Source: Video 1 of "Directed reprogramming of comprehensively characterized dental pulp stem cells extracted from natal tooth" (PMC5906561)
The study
The authors isolate dental pulp stem cells from a natal tooth of an 11-day-old girl, transduce them with Sendai virus carrying POU5F1, SOX2, c-MYC and KLF4 to make human induced pluripotent stem cells (hiPSC), and test what the hiPSC can differentiate into. Adult dermal fibroblasts and WI38 embryonic lung fibroblasts are handled in parallel.

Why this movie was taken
It is part of the test of differentiation towards mesoderm. hiPSC were seeded as single cells, grown in E8 medium, then put through a published cardiomyocyte protocol started with the small molecule CHIR99021 (6 to 12 µM tested). The caption does not say which of the three hiPSC sources (dental pulp, dermal fibroblast or WI38) is shown, nor the day of differentiation. Single panel, transmitted light, apparently without any fluorescent marker; the black bands above and below are only framing. No clock or scale bar is visible; frame interval and magnification are not given.

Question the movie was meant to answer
Does anything in the culture move or change shape during the recording and, if so, where and with what pattern in time?

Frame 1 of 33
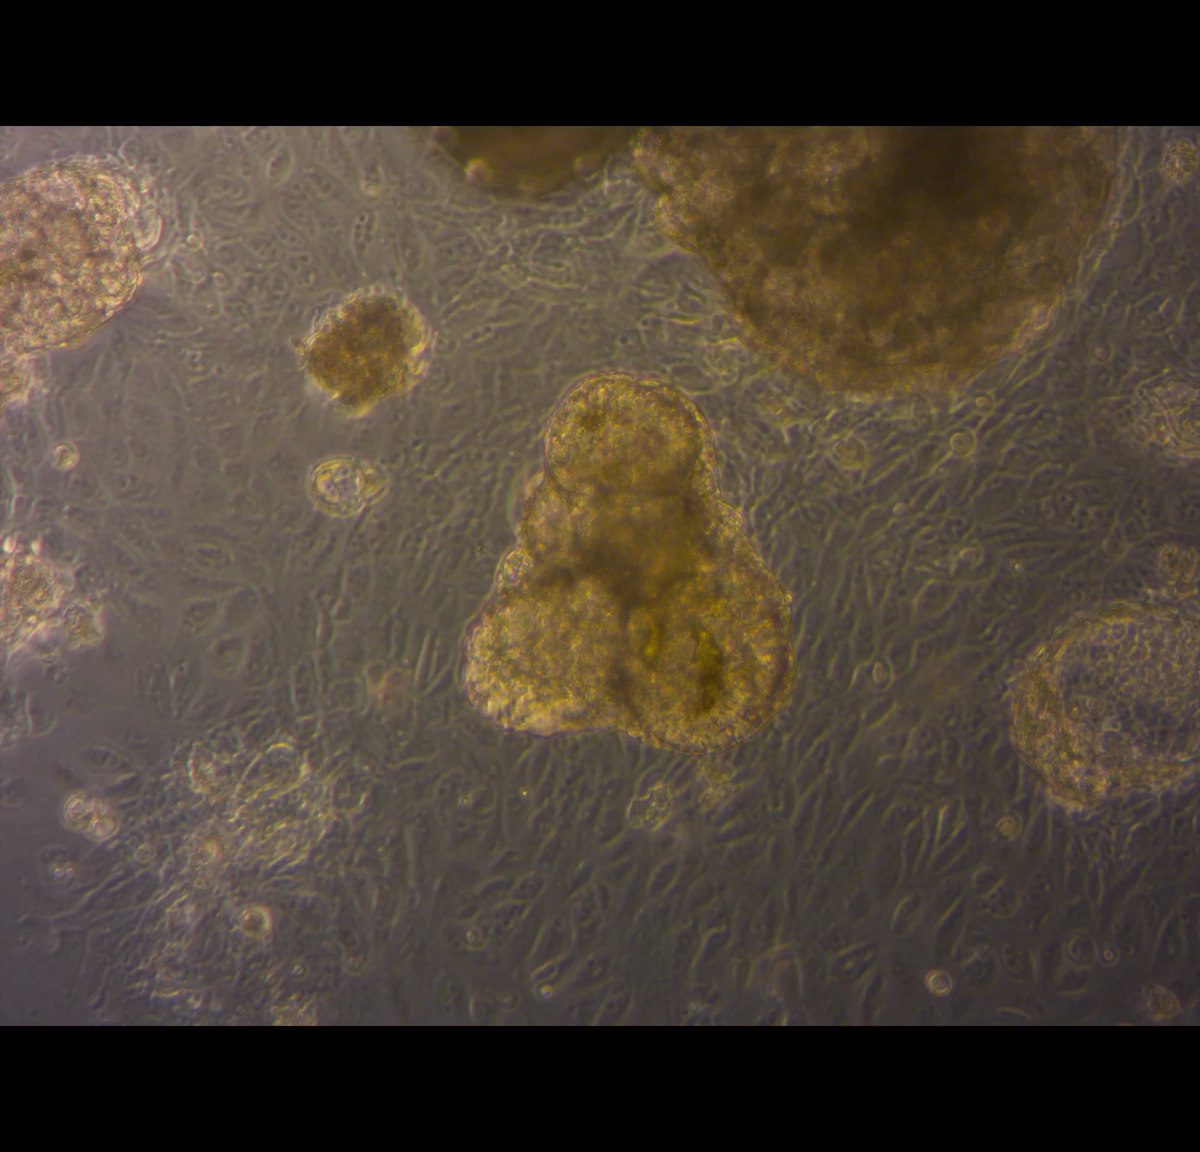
The culture has become a mixed tissue: human iPSC progeny have piled into dense, multilayered aggregates over a nearly confluent sheet of flat, elongated cells. CHIR99021 inhibits GSK3, which stabilises β-catenin and pushes pluripotent cells toward mesoderm; in other cardiac protocols, Wnt is later blocked so that some of this mesoderm becomes cardiomyocytes. Such cells fire spontaneously: each action potential admits calcium, sarcomeres shorten, and gap junctions spread the excitation so that a whole cluster twitches together, typically about once a second. The movie asks whether any cells here do this, and whether separate clusters keep a common rhythm.

The central three-lobed aggregate is thick enough to absorb and scatter light, as are the larger mass beyond it and a small compact cluster nearby. A neighbouring aggregate looks thinner in its middle, perhaps a cavity. The spindle-shaped cells between them lie in locally aligned streams, as fibroblast-like or other mesenchymal cells do, though shape alone cannot identify them. Rounded, bright cells and loose clumps are probably dying or poorly attached.

One still frame cannot separate contracting from resting tissue, and without a marker none of these clusters can yet be called cardiac. Contraction should appear as repeated, reversible shortening that tugs on adjoining cells; drift would carry a cluster along without that return.

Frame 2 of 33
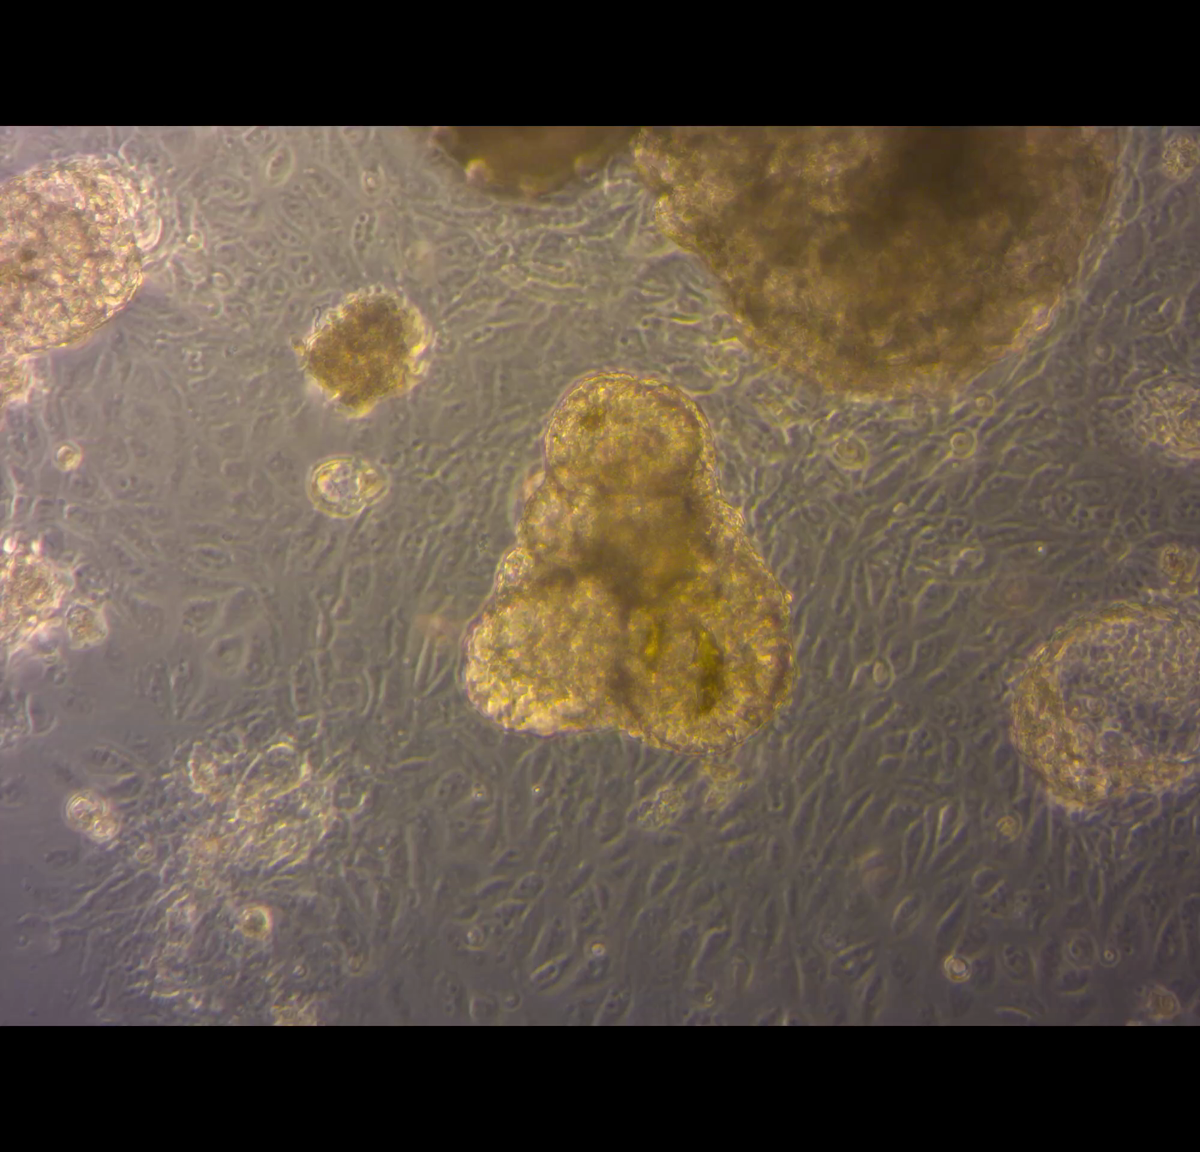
The attached tissue holds its shape over this interval, so no contraction can be called yet. The compact cluster, its ring-like small neighbour and the spindle cells around them keep the same outlines and spacing. The three-lobed aggregate differs only marginally at its edge, too little to separate a twitch from a slight shift without seeing it return.

What does move is loose material. Several rounded cells and specks have shifted toward the thin-centred aggregate by different distances, and one bright cell low in the field has travelled about its own width while the spindle cells beneath it stayed put. Unattached cells carried by flow in the medium would probably do this; crawling cells would be expected to spread and grip the sheet first.

This supports the earlier reading of the rounded cells as poorly attached, though not that they are dying. A resting phase between beats and non-contractile tissue would look alike here.

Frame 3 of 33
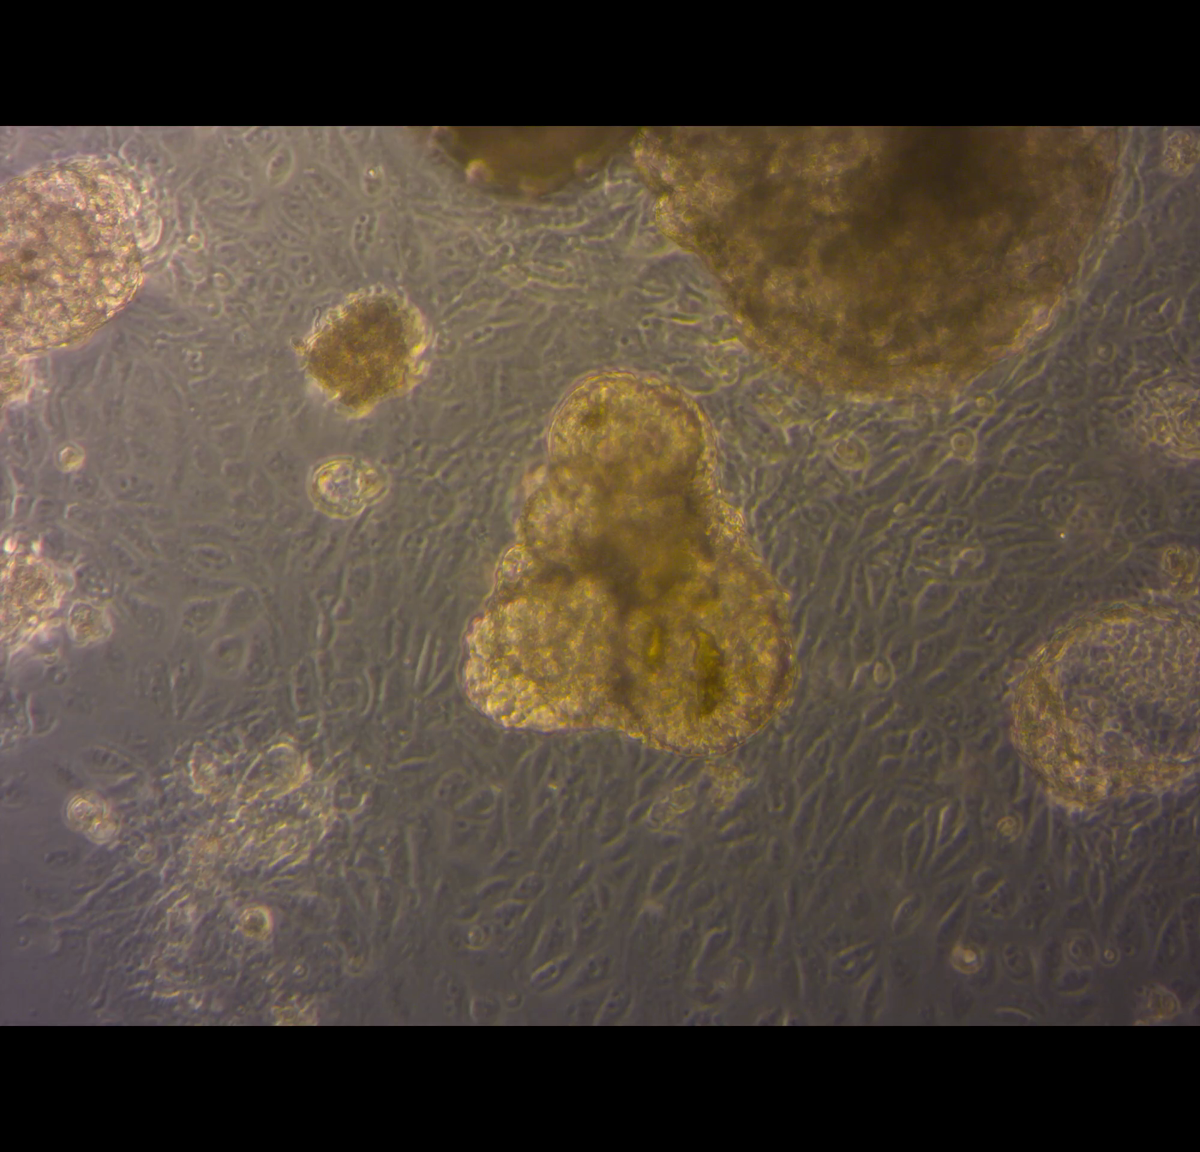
The three-lobed aggregate is now the best candidate for contracting tissue, because its lobes move in different directions at once. Its lower-left lobe lifts, the shadowed junction where the lobes meet shifts toward that lobe, the cleft in the opposite lower lobe sinks away, and the upper lobe slides sideways. Each shift is only about 1% of the aggregate's width, but the compact cluster and the spindle cells around it hold position, so movement of the whole dish does not explain it. Cells shortening inside a coupled mass would draw neighbouring lobes together and push others out in this way; a rigid aggregate rocking on the sheet would tend to carry its lobes along together. It is a possible twitch, and must return and repeat to count as a beat.

Loose cells and specks continue in the same general direction as before, specks farther than the larger rounded cells. This favours passive transport by the medium. The small clump beside the left-hand debris has also edged that way, so it is probably only weakly tethered.

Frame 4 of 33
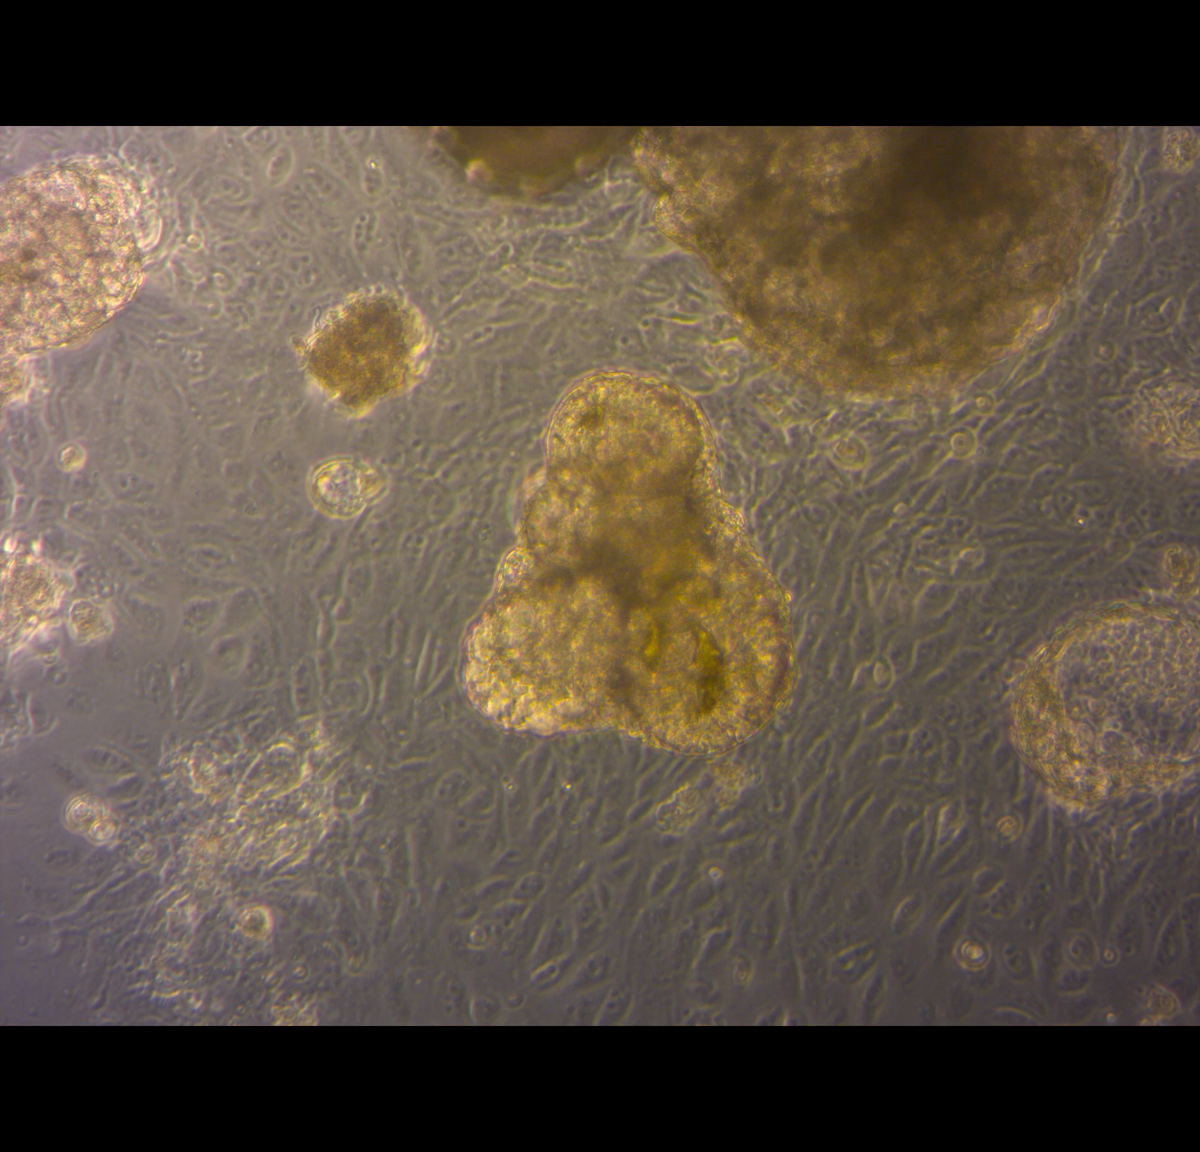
The three-lobed aggregate returns almost completely, so this is the first deform-and-return movement. The lower-left lobe settles back down, the junction and the cleft beside it return to their former places, and the upper lobe slides back, all within one step and to within a small fraction of the excursion. Tissue that shortened and then relaxed elastically would do this, whereas steady drag from the medium would not reverse. One excursion is not a rhythm, and an elastic mass knocked briefly could also spring back, but nothing struck it in view and the surrounding sheet stays still.

The frayed patch among the lower-left cells gains fresh granular material along its upper edge. This may be a loose clump drifting over it or coming off it; nothing here shows the patch pulling on its neighbours. Specks and a rounded cell keep travelling the same way, again with specks going farther, so passive flow remains the simplest explanation. The small clump by the left-hand debris barely moved.

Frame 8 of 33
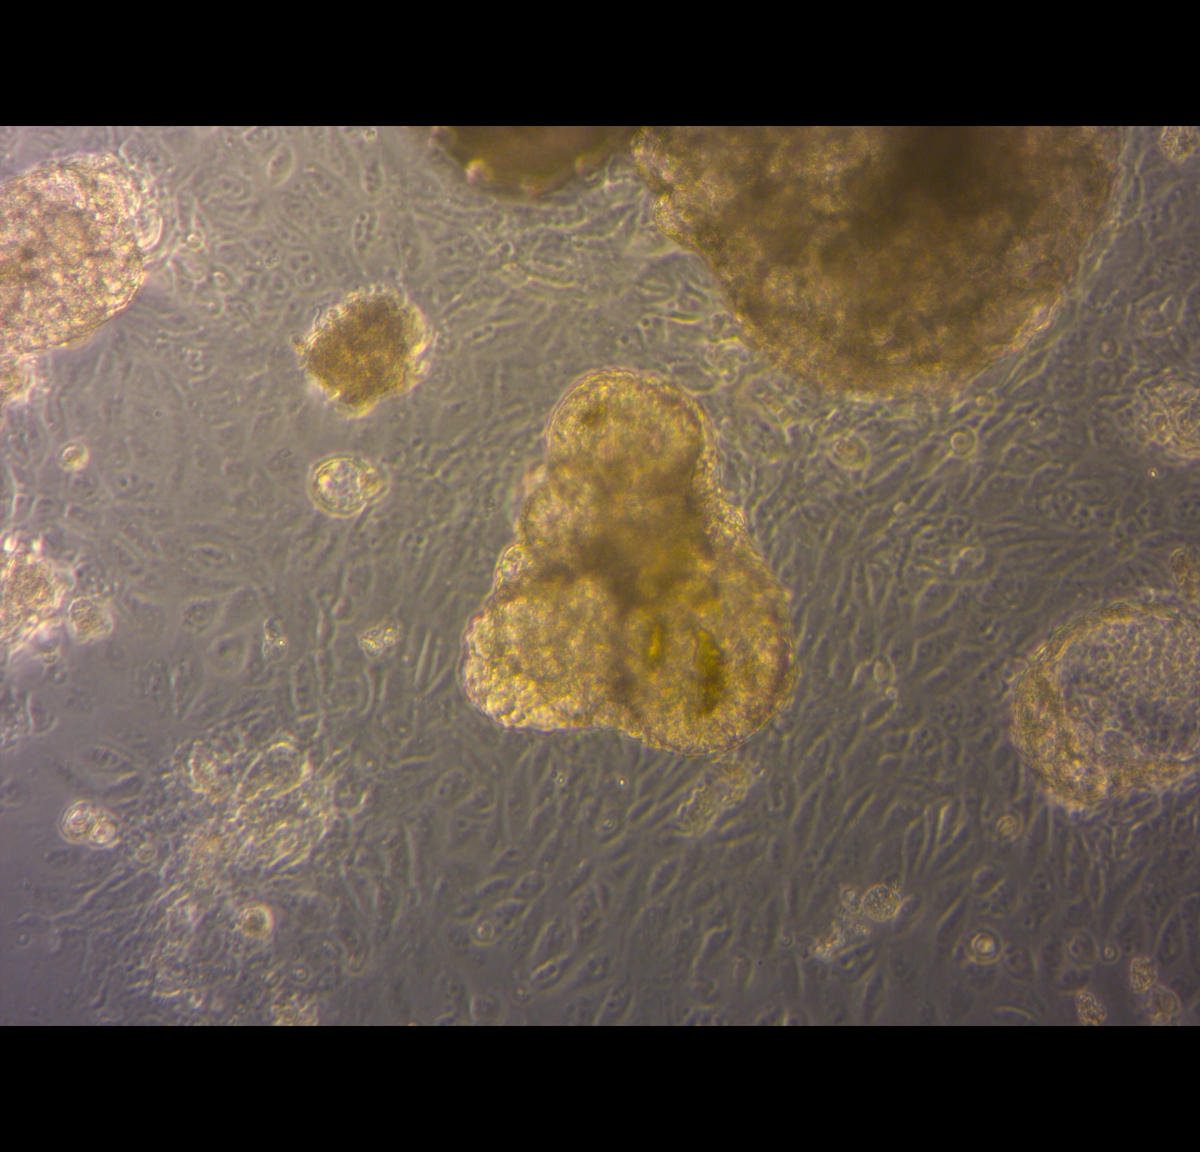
The three-lobed aggregate repeats the movement it made once before. It stays at rest for most of the interval, then in the last step its lower-left lobe lifts, the junction between the lobes shifts toward it, the cleft opposite sinks, and the upper lobe slides sideways, by the same small amounts and in the same directions as in the earlier twitch-like movement. An abrupt, stereotyped change after a pause suits coupled cells firing together and shortening along fixed paths. It has not yet been seen to reverse this time, so no rhythm can be read. The compact cluster and the sheet stay put.

The fluid, by contrast, carries loose material continuously. Two ragged clumps leave the edge of the frayed patch and advance side by side in nearly equal, slightly shortening steps; other clumps, one with a rounded body, enter from below and move faster at first. Attached spindle cells stay in place beneath them. What looked like fresh material at the patch was therefore this pair passing over it or coming off it.

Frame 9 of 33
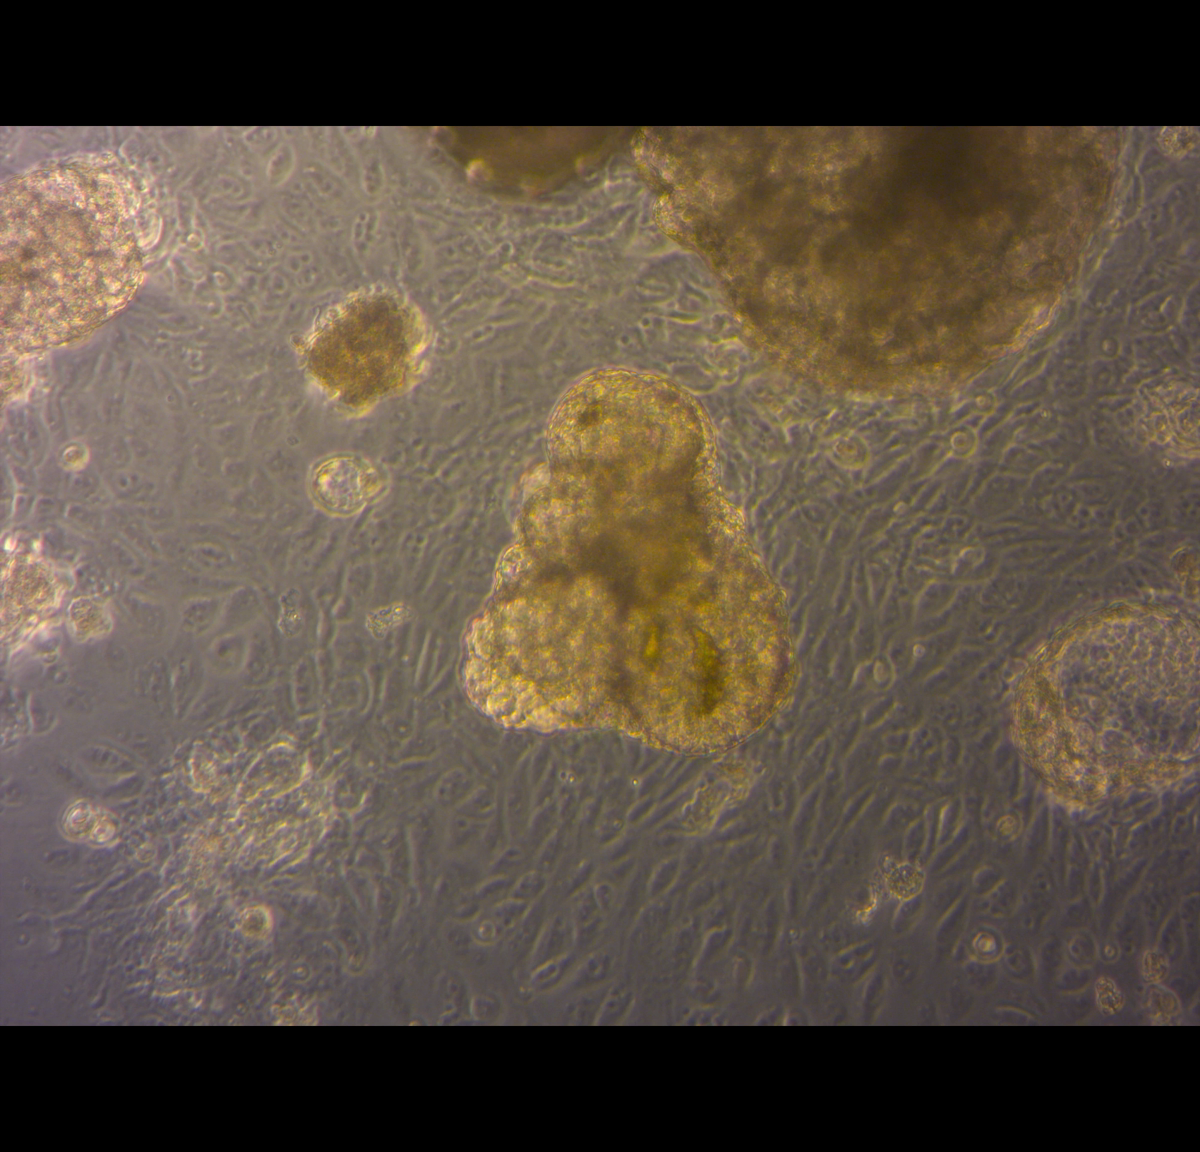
The three-lobed aggregate carries its deformation further instead of relaxing. The lower-left lobe stays lifted and the junction between the lobes shifts still more toward it, while the crown of the upper lobe now rises and that lobe's base draws inward, so that the border between upper and middle lobes stands out. The lower-left lobe moved first and the upper lobe followed, as if shortening in one part of the mass pulled on the next, although the order could depend on where the camera happened to catch the movement. The thin-centred aggregate keeps its rim in place, so it is not taking part.

Loose material still moves with the medium. Several separate clumps, far apart, advance together the same way, and the ragged pair keeps travelling in company. The compact cluster, its ring-like neighbour and some rounded cells do not move, so these rounded cells must be anchored, and roundness alone does not mean detachment.

